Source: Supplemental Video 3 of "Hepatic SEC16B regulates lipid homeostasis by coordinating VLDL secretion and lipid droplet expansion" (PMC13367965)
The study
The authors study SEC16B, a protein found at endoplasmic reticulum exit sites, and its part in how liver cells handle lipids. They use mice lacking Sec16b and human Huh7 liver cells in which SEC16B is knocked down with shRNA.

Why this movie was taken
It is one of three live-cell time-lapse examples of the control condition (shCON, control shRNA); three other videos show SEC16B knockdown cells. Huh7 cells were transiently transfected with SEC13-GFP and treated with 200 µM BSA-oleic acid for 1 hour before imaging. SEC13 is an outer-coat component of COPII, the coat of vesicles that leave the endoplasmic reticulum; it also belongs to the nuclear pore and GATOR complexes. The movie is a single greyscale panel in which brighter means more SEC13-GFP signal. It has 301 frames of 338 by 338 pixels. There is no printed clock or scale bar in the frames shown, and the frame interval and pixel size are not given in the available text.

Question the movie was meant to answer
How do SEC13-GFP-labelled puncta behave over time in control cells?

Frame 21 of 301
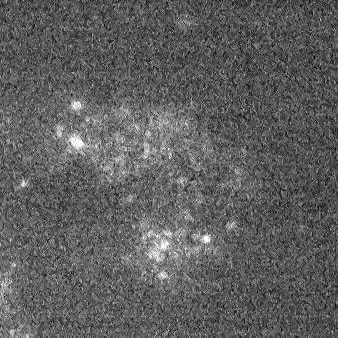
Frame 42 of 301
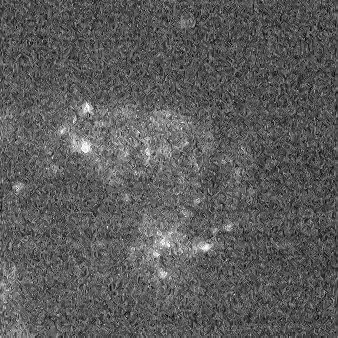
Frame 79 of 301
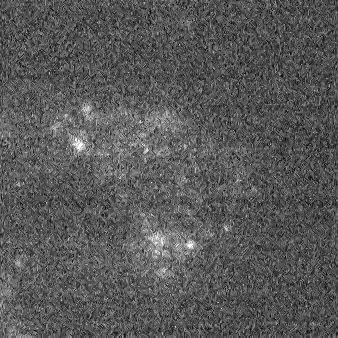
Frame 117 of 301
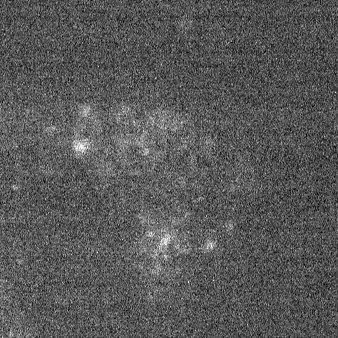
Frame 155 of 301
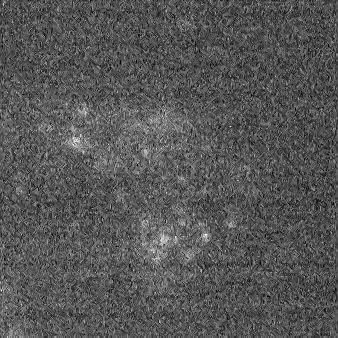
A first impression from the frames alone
Round trip to the cluster: fast approach, short stay at its edge, return to nearly the starting distance. Frames show the punctum well clear of the cluster at 69, against its margin at 78-86, and clear again by 95. It is then about as far out as before, displaced sideways at 95 and settling back by 103-112. It is compact and bright at its closest point, and a small extra spot lies between it and the cluster core at 78. The notes attribute this to ER tugging. Inference: approach, dwell and recoil would also fit a brief contact between an exit site and a central exit-site, ERGIC or Golgi membrane, with the site still tethered to its own ER. Fusion would not return it intact. One plane and one such visit cannot show exchange of material.

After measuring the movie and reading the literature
An ER exit site darts inward and returns
One SEC13-GFP spot in one control liver cell ran about 20 pixels towards a central cluster, slowed beside a small neighbouring spot without visibly touching the cluster, and came back along almost the same path within about 25 seconds; this fits known back-and-forth movement of ER exit sites, but the cause was not tested.

What cannot be tested comes first: this is one trip by one spot, with no second marker, so neither its cause nor any contact can be established here.

The trip itself is real. One object was fitted in 65 of 65 frames from 60 to 124, and the kymograph shows an unbroken line. It sat about 44 px from the central cluster, moved inward from frame 71, came within 25 px at frame 84 and was back at 47 px by frame 95. Cluster and neighbour hardly moved and drift was at most 0.3 px. At one frame per second the trip took about 25 s. In the 13 other 20-frame windows its radial range never exceeded 8 px; the two event windows gave 17 and 21 px.

Two details of the first reading need correction. The stay was a slow inward creep of about 0.5 px/s for some six seconds, not a halt. And the spot did not visibly reach the cluster: a dip separated it from a satellite 10 px away, with another trough before the core. The outward run was faster and retraced the inward one within about 2.5 px.

Contact is not supported, though not excluded. Aperture signal fell 15% across the visit, against 12% in the fading haze. Against my reading, the fitted volume dipped at closest approach and partly recovered, perhaps a fitting effect of the brighter surroundings, which I did not test. A detector that recovers this event found 20 independent out-and-back candidates elsewhere, in control and knockdown cells; 6 of 20 pointed at the brightest cluster, where chance gives 5. In Video 4 alone it was 5 of 8. The comparison is rough, since scale and hub are uncertain.

The simplest account is an exit site moving back and forth on one track, by a motor or with its ER tubule. Bidirectional motility of exit sites is already named in the literature (reference title), and COPII sites stay on ER tubules. Visits like those in yeast and plants remain possible but unshown.

The check for repeats found that 3 of 3 control videos overlap. This event appears in Video 2 at the same frames. In 7 of 7 frames tested, pixel noise shared by Videos 2 and 3 correlates at 0.72-0.75, against 0.05-0.09 with the next frame; Video 1 aligns with both, and the three offsets add up exactly. The control videos are crops of one recording, so they are not independent recordings, though they may centre on different cells. Supplemental Figure 6 pools 39 and 48 cells, so this need not affect its statistics.

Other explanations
1. Brief contact with a central exit site, ERGIC or Golgi membrane while tethered (about 20%). For: heading, slow phase of about 6 s by the satellite, quick return, dip in fitted volume at closest approach, 5 of 8 hub-directed candidates in Video 4. Against: dips separate the spot from the satellite and the core; before-to-after aperture signal follows bleaching within error, though no test established how small a step would be seen; 6 of 20 overall is near chance. Two-colour imaging, which the claim needs, does not exist here.

2. An endosome, autophagosome or aggregate carrying overexpressed SEC13-GFP (about 8%). Not testable without markers.

3. Overlap at another depth or a focus change (about 5%). Widefield imaging leaves depth open, but the spot narrows rather than blurs and its path is continuous.

4. Two different objects (about 1%). Refuted by frame-by-frame tracking and kymograph.

5. Drift, cell movement or repeated frames (under 1%). Refuted.

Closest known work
Nearest opened: PMC4021352 (passages): motors drive bidirectional motility in ER-to-Golgi traffic; it cites Gupta 2008, 'Kinesin-1 is required for bidirectional motility of ER exit sites', which I did not open, so that result rests on its title. Same: back-and-forth movement. Differs: no cluster visit in what I read.

PMC7390636 (opened, passages): COPII puncta stay on ER tubules in about 98-100% of 2 min tracks. Same: persistent ER-bound sites. Differs: no out-and-back events in what I read.

PMC7322076 (opened, passages): Arabidopsis exit sites captured and released by Golgi stacks. Same: approach and release. Differs: plants, two colours, association shown.

PMC10950332 (opened, passages): yeast ERGIC 'hug-and-kiss' with Sec13-marked exit sites, 2-3 s. Same: approach, stay, leave. Differs: the ERGIC approaches the exit site, in two colours.

Left as new: only the description of this one trip in a Huh7 cell.

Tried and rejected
Rejected: drift, repeated frames, identity swap. The excursion detector missed the known event in checks (tracking broke at frame 86); those runs are discarded and only a check, which recovers it, is used. That is a single positive control, reached after adjusting the tracker. Limits of a check: a scale factor of 2 between control and knockdown crops was assumed, while autocorrelation widths suggest less; some candidates may be swaps between crowded puncta; two of the control candidates are the same punctum; 'hub' is only the brightest blob. Rates must not be compared between conditions. A search for a signal step gave mixed results: aperture none beyond bleaching, fitted volume a transient dip; no sensitivity test was done. Knockdown videos showed no consistent overlap with one another.

